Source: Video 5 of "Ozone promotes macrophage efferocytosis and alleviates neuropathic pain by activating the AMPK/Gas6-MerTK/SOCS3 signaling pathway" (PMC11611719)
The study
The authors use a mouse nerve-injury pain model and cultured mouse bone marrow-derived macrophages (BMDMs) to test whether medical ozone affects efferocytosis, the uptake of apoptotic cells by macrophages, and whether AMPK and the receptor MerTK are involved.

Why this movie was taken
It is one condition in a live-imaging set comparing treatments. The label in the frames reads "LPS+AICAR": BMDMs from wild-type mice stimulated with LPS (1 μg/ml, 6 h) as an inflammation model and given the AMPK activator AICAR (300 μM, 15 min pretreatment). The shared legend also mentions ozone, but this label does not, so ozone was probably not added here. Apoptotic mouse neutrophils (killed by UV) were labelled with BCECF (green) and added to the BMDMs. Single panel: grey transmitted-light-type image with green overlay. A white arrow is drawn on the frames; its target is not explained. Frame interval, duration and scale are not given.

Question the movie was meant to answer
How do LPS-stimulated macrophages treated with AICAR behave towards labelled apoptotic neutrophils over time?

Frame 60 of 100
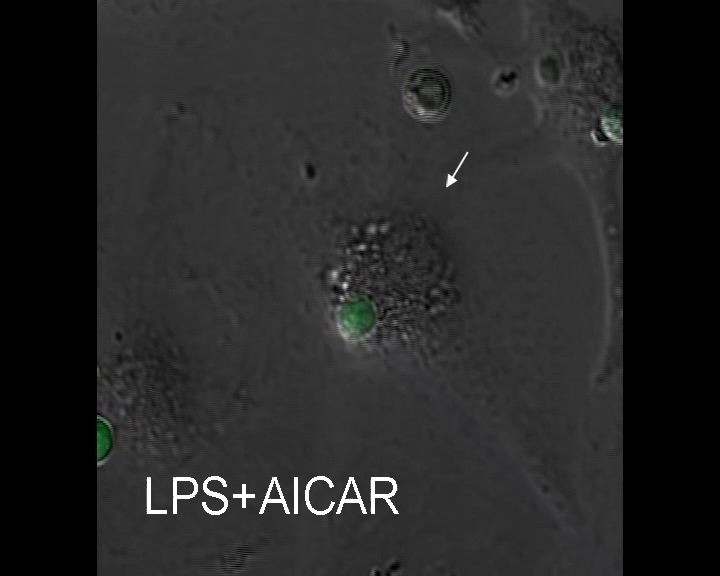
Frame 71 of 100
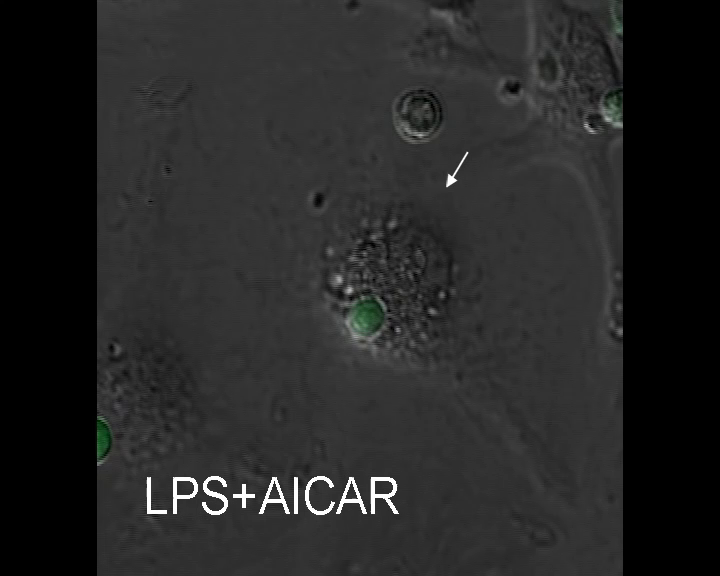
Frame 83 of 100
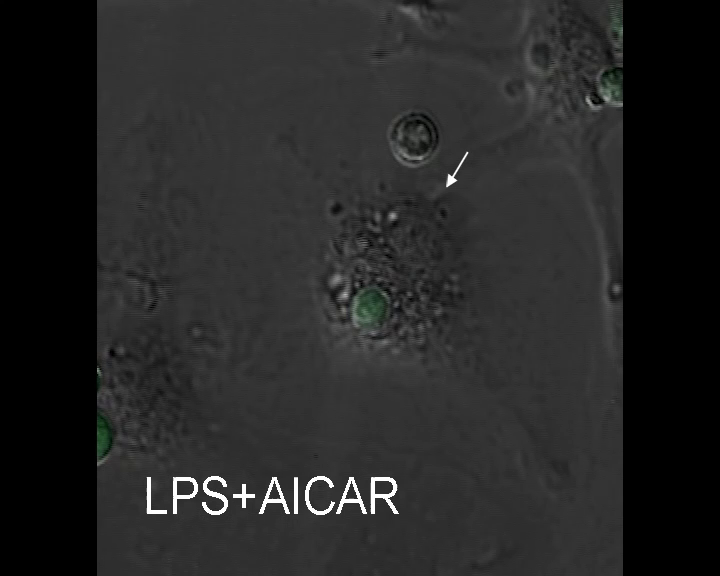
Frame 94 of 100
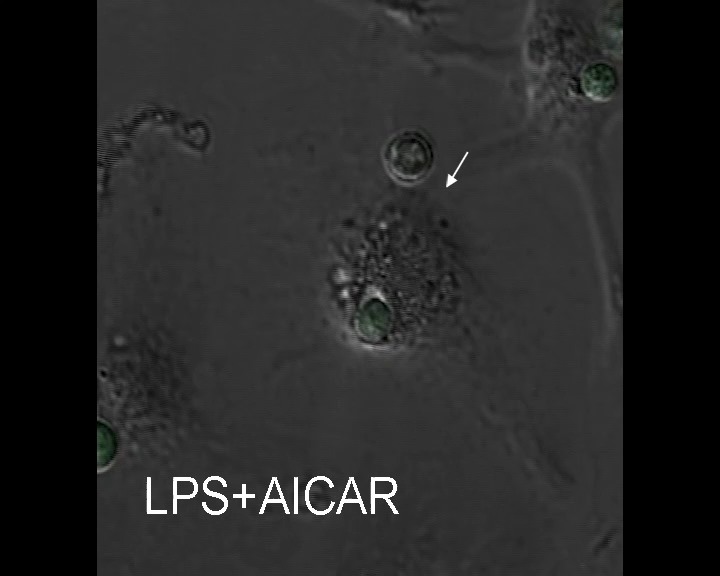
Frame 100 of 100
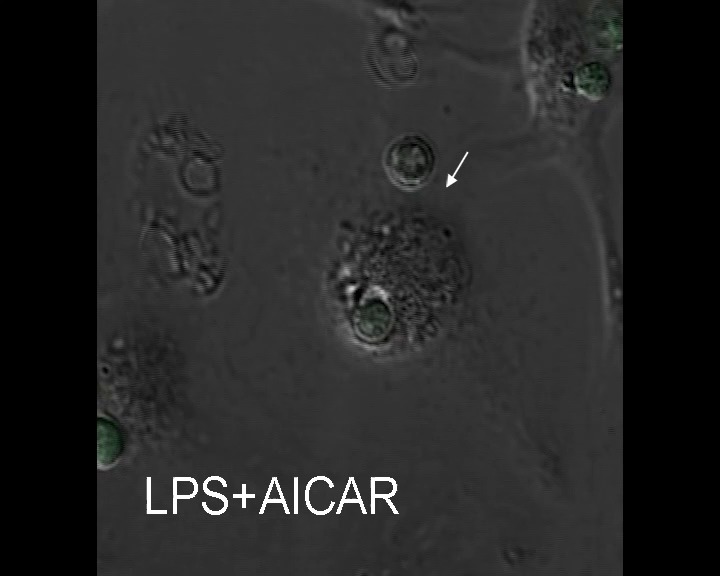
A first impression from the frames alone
A fluid-like gap opens around the corpse only after it is embedded, while it slips outward and loses BCECF faster. Frames show the corpse surrounded by vesicle-rich cytoplasm at 83-85. A refractile crescent then appears on its inner side by 88, becomes peaked by 94, and a dark gap opens beside it by 97. A double contour also runs along its outer side. The corpse shifts back outward and BCECF falls faster over the same frames. Inference: a tight phagosome may become spacious by fusing with vesicles or macropinosomes, with the swelling pushing the corpse outward as pH falls. The order (embed, swell, recoil, fade) would then mark when the compartment seals. Alternatives are a neighbouring vacuole, shrinkage of the corpse, or a focus change. The corpse looks round again by 100, which weakens shrinkage.

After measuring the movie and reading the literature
Clear gap opens around a swallowed dead cell
In one macrophage, after a dead neutrophil had sunk in and lost about half of its remaining green dye, a clear-looking space opened beside it and was still there, wider, when the film ended; fluid filling is likely but was not tested.

The deciding tests are missing: the movie has one focal plane, no membrane or fluid marker, no quencher and no pH-insensitive dye. What follows is one clear cell. Of eight docked or embedded corpses examined in zoom, one shows the sequence clearly, one partly and six do not.

A macrophage that swallows a dying cell closes a membrane around it, acidifies the compartment and digests the contents. The first reader proposed that here a tight compartment loosens late, pushing the corpse outward while its dye fades faster.

The gap is visible. At 83-85 vesicle-rich cytoplasm surrounds the corpse and its bright rim is almost lost. A bright band appears above it at 86 and widens from 4 px at 88 to 11 px at 100, its peak moving from 20 to 29 px from the corpse centre. A dark line opens on the outer side. The corpse does not become smaller than before embedding. Against this reading, a thin rim was already there at 74-78, the upper green edge retreats 3-4 px after 88, bright area dips at 93-97, and onset coincides with a dip in sharpness, although the band remained after sharpness recovered.

The order needs correcting. Green fell about 0.7% per frame at 60-81, 13% at 81-86 and 3% by 94-100. The fast fade therefore accompanies embedding and comes before the crescent. The outward slip is modest: the cell also moved, and the corpse only regained its distance at 76-81.

Fluid filling of a close-fitting compartment is my preferred reading, at about even odds. Fluid, sealing and acidification are untested. Fading alone does not show acidification: a free corpse lost its green without engulfment, and a corpse at the left edge dropped 40% in one frame, 83-84, while a pale right-hand corpse stayed constant. A neighbouring vacuole, an unclosed cup, a height change and transient corpse swelling remain possible.

The partial repeat is in saline, and that corpse's green area halves. Other corpses enlarge, turn granular, shrink or keep their green without a growing gap; the non-embedded corpse under LPS shows neither fade nor gap. Nothing ties the sequence to AICAR.

The paper, in the passages, Figure 3 and supplement text read, reports phagocytosis indices and stills only. Spacious compartments around apoptotic cells are already described. In eight searches I did not find the delay, fade first and space later. It is a lead for fluid-phase dextran, a membrane dye and a late quencher.

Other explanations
(a) Neighbouring vacuole against the corpse, about 15%. For: one-sided; bright vesicles on that side. Against: none seen arriving; a dark line also opens on the outer side.
(b) Unclosed or late-closing cup open to the medium, about 12%. Against: cytoplasmic texture all round at 83-85. Not testable without a quencher.
(c) Focus or height change of the corpse, about 13%. For: corpse and cell moved at 82-88, sharpness dipped at 86-90. Against: the band is widest after sharpness recovers; the free corpse stayed equally sharp.
(d) Transient swelling of the corpse then retraction, about 10%. For: green extent 35 px at 88 to 29 px at 97-100; the partial repeat in Video1 has a shrinking corpse. Against: the outer band peak itself moved 9 px away.
For the FADE separately: lysis or dye leak competes with acidification. A free corpse lost most green without engulfment (9-21) and the left-edge corpse dropped about 40% in one frame.
Swelling pushing the corpse outward: cannot tell.

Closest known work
Nearest, PMC3485219 (opened, matched passages): states that apoptotic signals stimulate ruffling and large, spacious fluid-filled vesicles while Fc receptors give tight phagosomes. Same: fluid space around apoptotic cargo. Left as new: only the order, a close fit first and a gap after the dye fade, in one cell.
PMC9184625 (opened, matched passages): macrophage efferocytosis; contrasts tight Fc phagosomes with cargo-free volume and infers a modest residual volume. No late gap in the passages read.
PMC11024195 (opened, matched passages): a two-colour probe separates uptake from corpse acidification. No gap in the passages read.
PMC13143211 (not opened, abstract opening only): early macropinosomes fuse with phagosomes; a candidate fluid source, not tested here.

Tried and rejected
Shrinkage below the pre-embedding size: not seen, but retraction of 3-4 px at the upper edge after frame 88 is present. Lamp or exposure step: unlikely, right corpse constant, though pale. Pure defocus: unlikely, not excluded. Gap driving the fast fade: rejected in this cell, fade comes first. AICAR-specific effect: not supported; the partial repeat is in saline and both AICAR-only corpses lack it. Leaked dye in the gap: little or no green (0.0 at 97 and 100, 1.17 at 92), but quenched or diluted dye would look the same. Patch drift estimates were unreliable because cells move independently; the cell outline was used. Automated tracking failed for Video3, judged by eye; Video4 also by eye.

